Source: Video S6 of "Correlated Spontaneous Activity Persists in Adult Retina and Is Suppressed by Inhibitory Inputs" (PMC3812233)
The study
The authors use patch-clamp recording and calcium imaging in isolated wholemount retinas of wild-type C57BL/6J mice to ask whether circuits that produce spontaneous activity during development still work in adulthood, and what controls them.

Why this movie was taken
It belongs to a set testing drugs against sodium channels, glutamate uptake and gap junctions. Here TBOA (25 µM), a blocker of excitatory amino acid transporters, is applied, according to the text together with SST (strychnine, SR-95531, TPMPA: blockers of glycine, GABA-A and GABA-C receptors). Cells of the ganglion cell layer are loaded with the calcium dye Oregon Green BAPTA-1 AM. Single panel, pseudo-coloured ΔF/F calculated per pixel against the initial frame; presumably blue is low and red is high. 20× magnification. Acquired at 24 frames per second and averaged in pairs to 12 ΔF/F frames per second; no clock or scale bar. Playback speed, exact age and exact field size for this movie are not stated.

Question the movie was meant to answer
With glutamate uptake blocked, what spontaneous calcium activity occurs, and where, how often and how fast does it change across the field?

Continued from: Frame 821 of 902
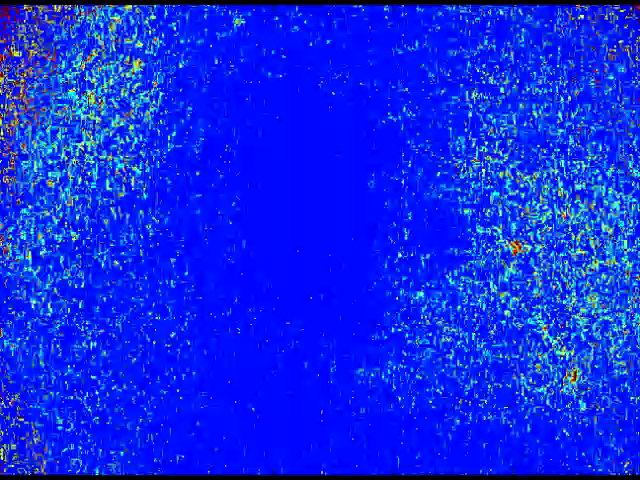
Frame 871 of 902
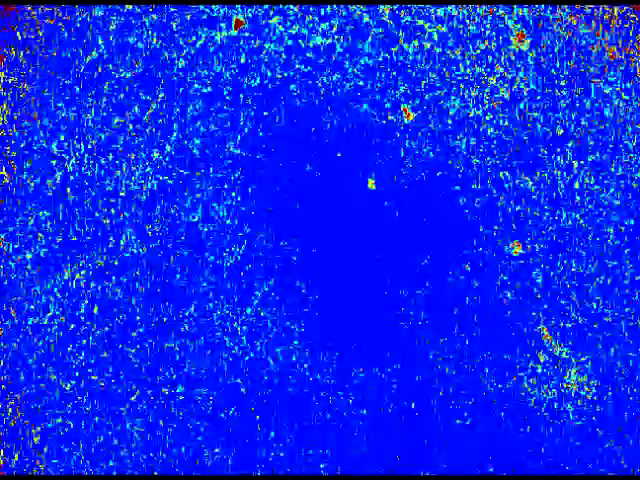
The two excitations in the ganglion cell layer now close around the quiet centre and join along the upper border. Taking 30 movie frames as 1 s, both sides strengthen for the first half-second or so. The tissue between them then fills over roughly 0.8 s, while calcium falls across the far side. Each front probably recruits rested tissue by local glutamate release; if they collide, each should stop at the other's refractory wake, but that is not yet visible. On the first-active side, a weaker arm spreads down and around toward the lower centre.

Cells join in sequence: somata along the far side's inner margin brighten first, then one near the upper border about 0.8 s in. Another, between the sides, fires early and stays high. One small signal lights up at the centre's own edge while its surroundings look quiet. That cell may have dendrites in active tissue, or the scale floor may hide weaker neurite signals there. Below the recovered far side, the elongated, process-like signal dims with the wave but brightens again by the end, beside the fading lowest soma. Its return after the wave has passed suggests renewed local activity, or slight tissue movement, rather than residual calcium.

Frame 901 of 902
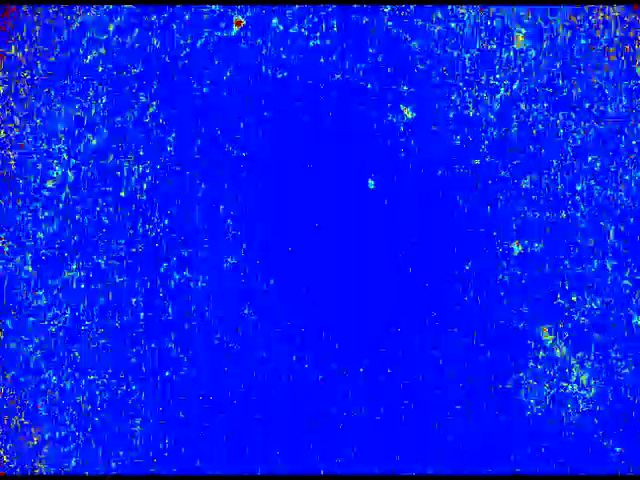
The ganglion cell layer is recovering after the two excitations met. Over about 1 s, taking 30 movie frames as 1 s, calcium falls along the upper border where they joined, and no front emerges on either side. This fits mutual extinction, each wave running into the other's refractory wake, though both may simply have lost drive. On the first-active side the outer edge has already returned to baseline, and the inner margin, recruited last, clears last, so recovery again follows the order of recruitment. No invasion of the centre is visible.

Most somata fade with their surroundings, including the small one at the centre's edge. The one between the sides stays strongest while nearby neurites quieten, so slow clearance or continued firing still fits. The elongated signal on the lower far side holds its renewed level while the lowest soma beside it fades, making simple clearance of one process unconvincing; sustained local firing or slight tissue movement are alternatives.

Across the movie, with uptake reportedly blocked, excitation stays transient and wave-like, and local re-firing takes roughly 4–13 s. This movie alone, without a TBOA-free recording of the same field, cannot show what TBOA adds.

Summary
The adult ganglion cell layer fired repeated, self-limiting calcium waves. With inhibition and glutamate uptake reportedly blocked, bipolar-cell glutamate probably spreads to neighbouring synapses and recruits tissue patch by patch. Glutamate itself was not imaged, and gap junctions could contribute: two companion movies with the gap-junction blocker MFA show no waves, although MFA is not perfectly selective.

Each ΔF/F image appears to be repeated for about 2.5 movie frames, so at 12 images per second the movie covers about 30 s. A brief excitation in the lower far corner peaked near 0.6 s. The first full wave rose along one side within the first second and left the far side by about 6 s. A slower second wave re-entered from about 8 s and died beside the centre. A third entered from the lower border near 12 s and crossed the far side by 16 s. A fourth began on the first-active side near 15 s and a fifth on the lower border near 18 s; both failed. A sixth climbed the far side from about 25.5 s, joined a separate or externally connected excitation near 28 s, and both faded. Recovery behind fronts suggests refractoriness, perhaps from vesicle depletion or receptor desensitisation.

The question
The movie answers partly. It shows propagating waves, not synchronous flashes or a lasting plateau: frames 31–169 show the first crossing, 351–475 the third and 767–901 the last. Waves came from the first-active side, lower border and far side. At least six waves, plus brief or separate local excitations, occurred in about 30 s, with local re-firing after roughly 4–13 s. Fronts covered about 0.1–0.3 field widths per second. Micrometre speeds are unavailable without a scale bar, and true initiation sites may lie outside the field. The companion SST-only movie also shows waves that sweep and recede, so TBOA is not needed for them; with no TBOA-free recording known to be from this field, its effect on rate or speed, and whether glutamate spillover carries the waves, cannot be judged here.

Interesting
The same few somata respond in successive waves: five rise in the first, third and sixth (frames 143–175, 435–469, 849–871), and the lowest far one also in the opening and fifth events (frames 17, 618). They often outlast nearby neurites. They may be particularly excitable, heavily loaded or slow to clear calcium. The recurrence is measured, the cause is not. Targeted recording during imaging, then RBPMS staining, could distinguish firing from clearance and identify ganglion cells.

Later waves skirt most of the centre, although the first crossed it. Low excitability is possible, but the central signal sinks until nearly all of it lies at the display floor (frames 501–901, with a weak return near 601), which could hide weak responses. The companion movies without waves decline in the same way, so bleaching or drift is the likely reason. Confidence in a biological barrier is low. Raw fluorescence with bleach correction, or central patch-clamp, would test it.

Waves two, four and five stall, the second and fifth near recently active tissue. The fifth stops where the fourth had fired 3–4 s before. Partial refractoriness is plausible, with moderate confidence. Paired glutamate puffs at varied intervals, combined with iGluSnFR imaging, could separate failed release from failed postsynaptic response.

